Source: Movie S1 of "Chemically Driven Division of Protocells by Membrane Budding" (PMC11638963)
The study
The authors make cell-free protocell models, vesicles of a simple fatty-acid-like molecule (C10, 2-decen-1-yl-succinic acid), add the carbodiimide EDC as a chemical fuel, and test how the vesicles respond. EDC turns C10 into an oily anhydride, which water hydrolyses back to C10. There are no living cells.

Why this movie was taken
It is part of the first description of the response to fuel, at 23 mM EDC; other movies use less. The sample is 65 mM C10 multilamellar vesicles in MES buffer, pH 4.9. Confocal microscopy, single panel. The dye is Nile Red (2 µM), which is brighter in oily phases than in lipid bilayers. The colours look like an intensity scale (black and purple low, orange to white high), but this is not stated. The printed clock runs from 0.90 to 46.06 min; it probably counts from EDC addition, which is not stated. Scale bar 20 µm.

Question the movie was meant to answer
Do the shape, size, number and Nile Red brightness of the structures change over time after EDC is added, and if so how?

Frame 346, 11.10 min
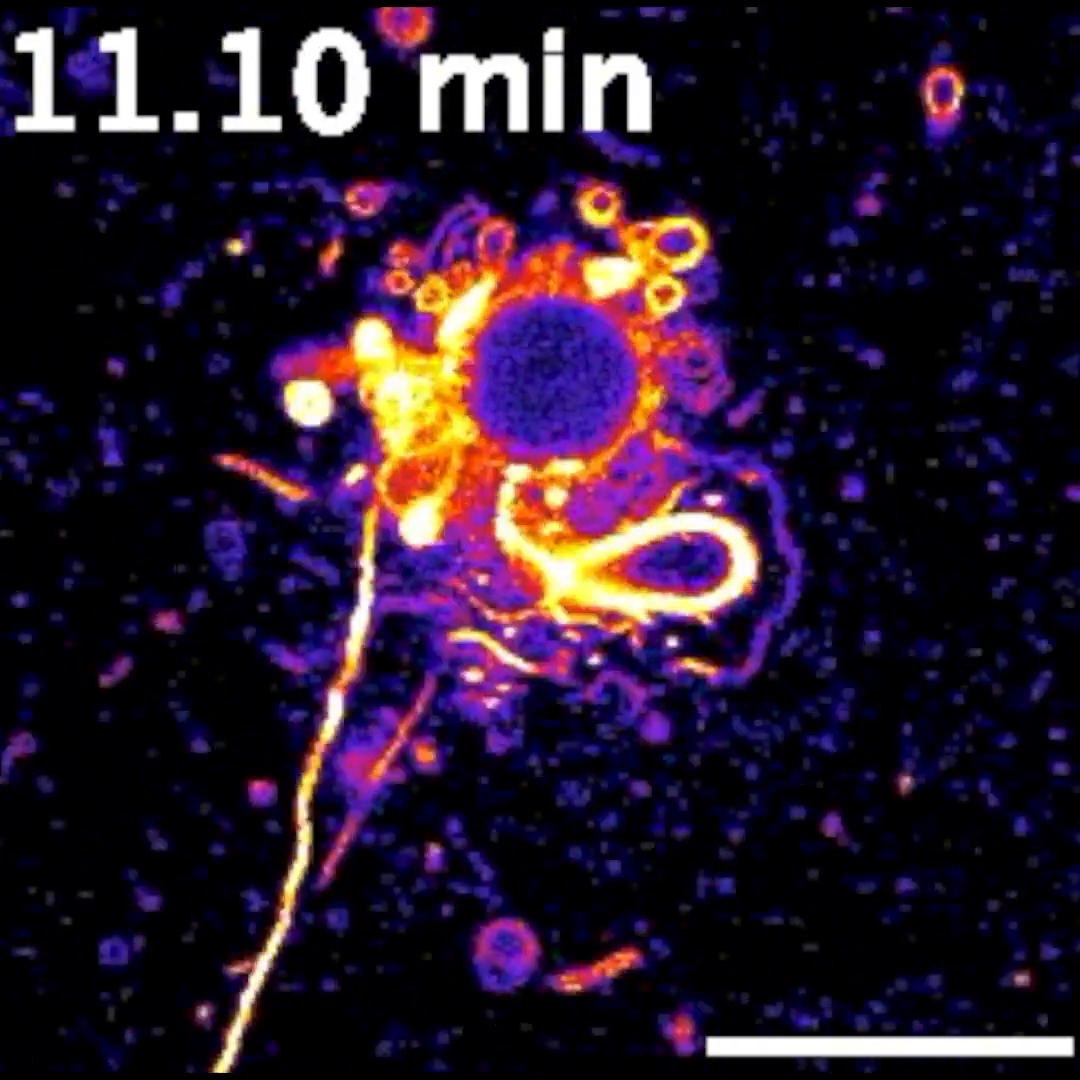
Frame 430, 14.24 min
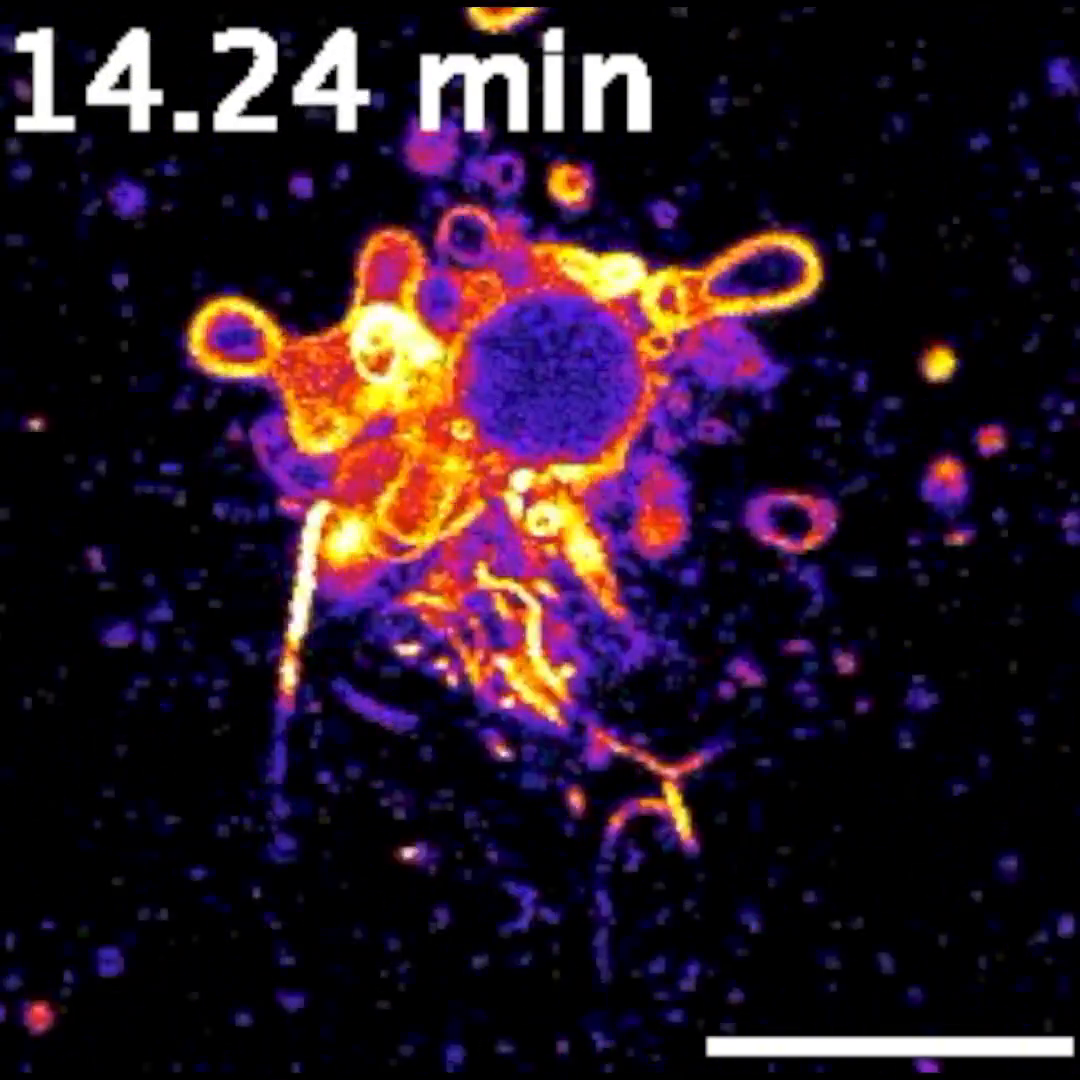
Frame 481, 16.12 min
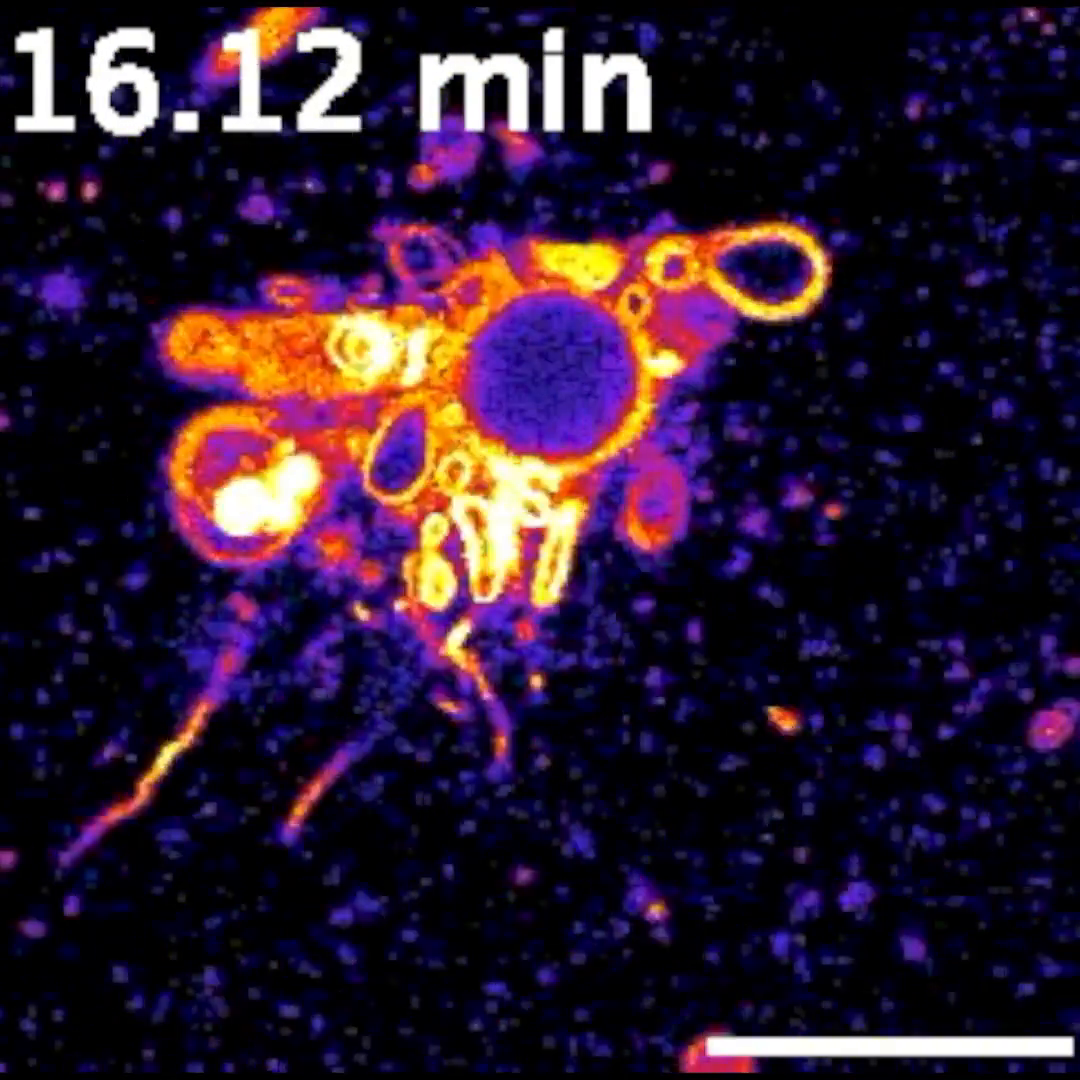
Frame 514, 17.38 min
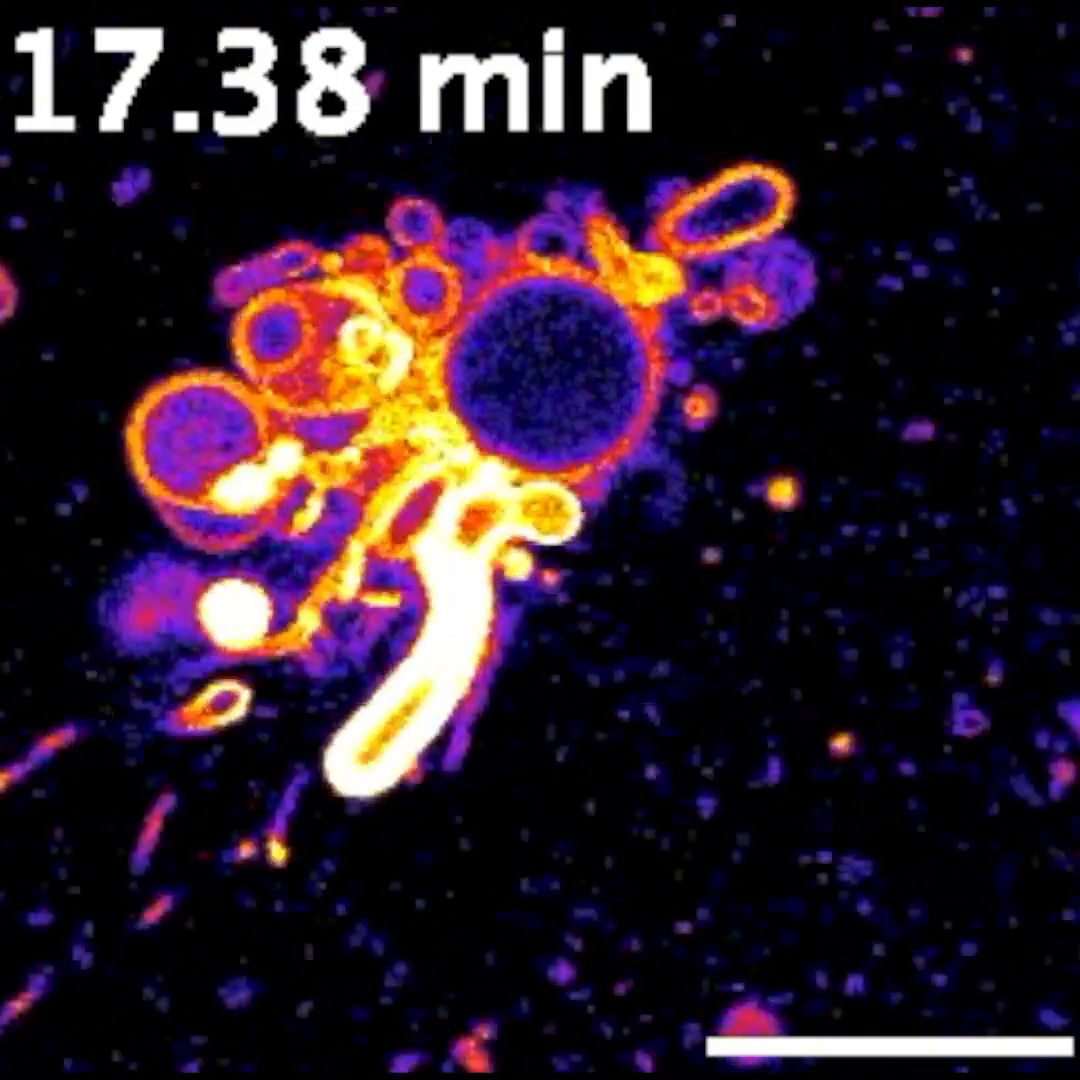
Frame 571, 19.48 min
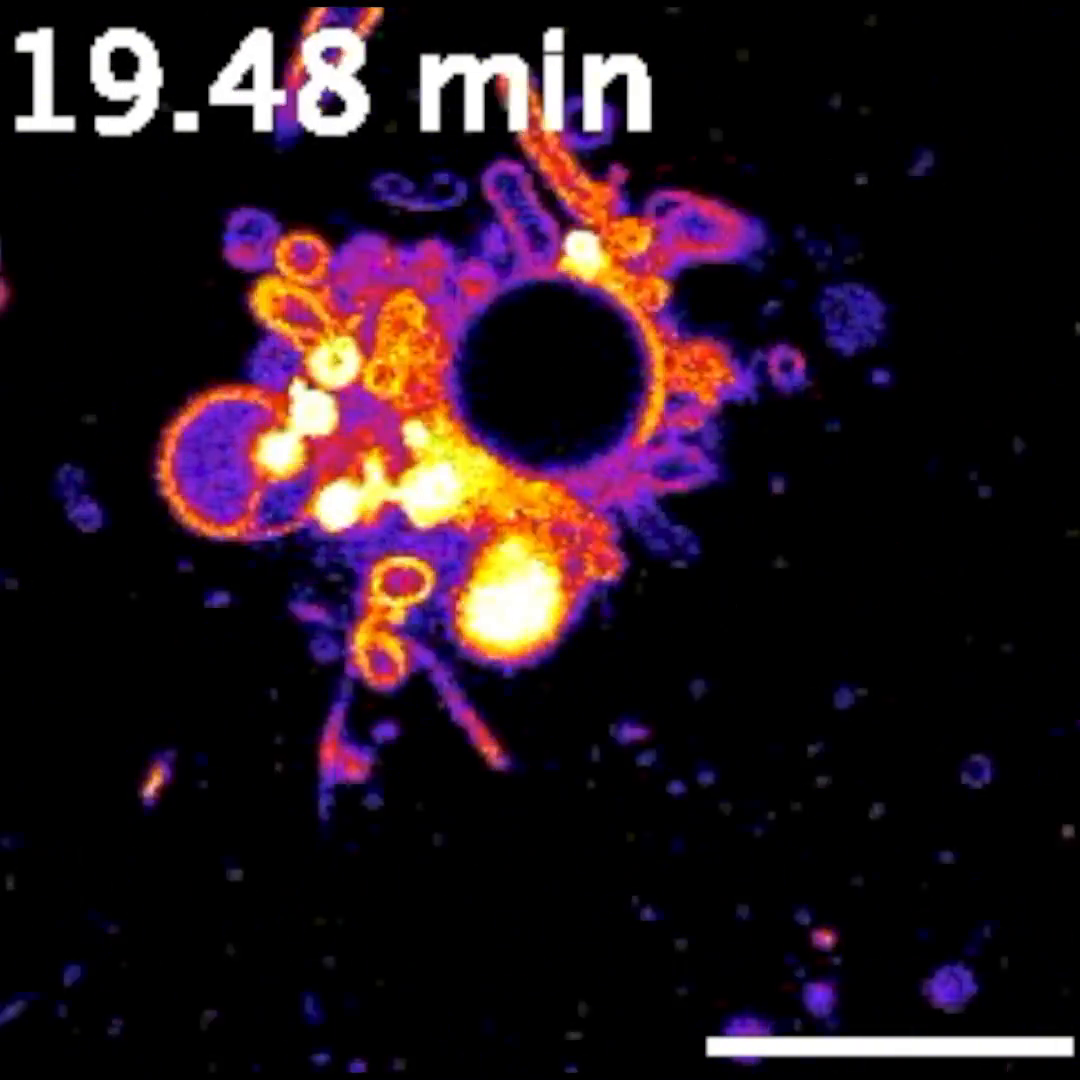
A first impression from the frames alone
A long-lived bud on a neck may become a free vesicle: a possible complete budding event. Seen in frames: a hollow bulb on a narrow neck persists from about 11 min to 17.70 min, and by 18.94 min an elongated hollow body occupies its place and still reaches the collar. At 20.06 and 20.30 min a hazy vesicle lies just beyond that site without a visible link. By 20.96 min a free closed elongated vesicle of ~7–9 µm lies on the same side, moved further out at 21.50 min. The notes treat the bulb and the tumbling free vesicle separately. Inference: these may be one membrane that stretched, lost its neck and left as a daughter compartment, which matters for protocell division. Loss of a thin neck through tilt or focus, or replacement by another vesicle while hazy, would look similar.

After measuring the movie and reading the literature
An attached bulb grows, then floats free
One hollow membrane bulb on an oily droplet was followed as it grew to about 12 µm, lost its visible link within about seven seconds and drifted off as a free vesicle, about eleven minutes before the droplet itself disappeared.

What cannot be tested comes first. Proof that a membrane neck was cut needs a z-stack or photobleaching; these movies have one plane. The cause of release is untested.

What is seen concerns one bulb. After fuel, the C10 vesicle becomes an oily droplet and new membranes sprout around it. A bulb on the upper right grows from about 4 µm at frame 349 to 11.6-11.8 µm at 562. Its base is a neck at first, then broad by 544-556. At 562 it lies beside the collar with a waist; by 577 it has tilted, so that only a ring-shaped section is in focus. The strongest bright path to the collar is 102-117 through 574, 54 at 577, 86 at 580 and 1.0 at 583. A tapered bridge visible at 580 is gone about 7 s later. The body drifts about 16 µm by 631 and lies flat again at 604-625.

Same membrane is an inference, at about 88%. For it: continuous tracking, comparable size and the waist seen again. Against it: the free body is 10-15% shorter, its wall is slightly dimmer, the link measure is not monotonic, and for about 1.2 min the whole body is not in view. A second round vesicle overlaps it at 586-595 and is then no longer distinct, so fusion is possible, though the bulb was full length beforehand. The base looked closed at times, so unsticking of an already closed vesicle competes with scission.

Movie S2 is the wide field of the same recording. Among 6 droplets viewed at zoom, 2 clearly release a large vesicle while the droplet persists, 2 are ambiguous and 2 show no resolvable release. In other recordings at 10 mM, S3 shows a cluster leaving and S4 does not resolve release.

Division is the wrong word: the parent is an oil droplet, and the authors say the high-fuel route is not division. The paper already reports elongated attached vesicles that finally separate, proposes pinching off, pictures this bulb in Fig. 1A, draws the step in Scheme 1B and follows a detachment at lower fuel in Fig. 2A. Fig. S9 probably shows the free body at 20 min. PMC6336860 reports bud, neck and release in another chemistry. What is left is timing: the text has vesicles attached until the droplet disappears, but this one left near 19.9 min and the droplet was still visible at 30.8 min. The finding is real and largely ordinary.

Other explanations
1) Replacement by another vesicle: no large body enters in 562-604 except the separately visible round one. About 5%.
2) Ring plus round vesicle fused at 595-601: they overlap and the round one is no longer seen after. Against: full length and waist already at 562; free area (27-45 µm²) is not clearly above attached (34.5-41). About 7%; the bulb would still have been released.
3) Thread hidden by focus or black level: none in S2's display, but that is the same single-plane data; a path of 22 reappears at 619 where a small vesicle lies between. About 20%.
4) Already closed and only stuck: base looks closed at 508-532 and the near end is rounded at 562; the link dips at 577. Against: bridge at 580. About 35-40%, overlaps with the main reading on release.
5) Splice or stage jump: not supported; droplet stays in place at release.

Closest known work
Nearest: PMC11638963 (source; opened): same system; attached elongated vesicles that later separate; detachment with the mother intact shown at 10 mM. New here: only the timing and course of one release at 23 mM (plus one similar droplet), before the droplet vanished.
PMC6336860 (opened, passages): phospholipid-making giant vesicles bud, a thin neck disappears, the daughter separates; other chemistry and a vesicle parent.
PMC9224789 (opened, passages): review of budding, neck fission and anhydride-fed vesicle self-reproduction; notes buds can stay joined by a neck and that FRAP was used to show separation.
PMC8306738 (search abstract only): urea-urease driven budding.

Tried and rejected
Fixed-threshold segmentation of the attached bulb failed (always merged with the collar up to 574), so a bottleneck measure and hand-drawn masks were used; the bottleneck reads over 100 when visibly attached and near 1 when visibly free. My first count of 'about 2 probable' further cases was re-checked: the upper and small droplets proved ambiguous, the right-hand one clear. My first statement that free and attached areas are both 35-41 µm² was too tidy; the free range is 27-45. Later fate in S2: goes hazy and leaves the plane, so the body at the S1 edge at 655-661 is not claimed as the same. S2's clock runs roughly 0.8-1 min behind S1's; events were matched by shape. Collar brightness as a bleaching control was dropped because bright oily bodies enter the region.

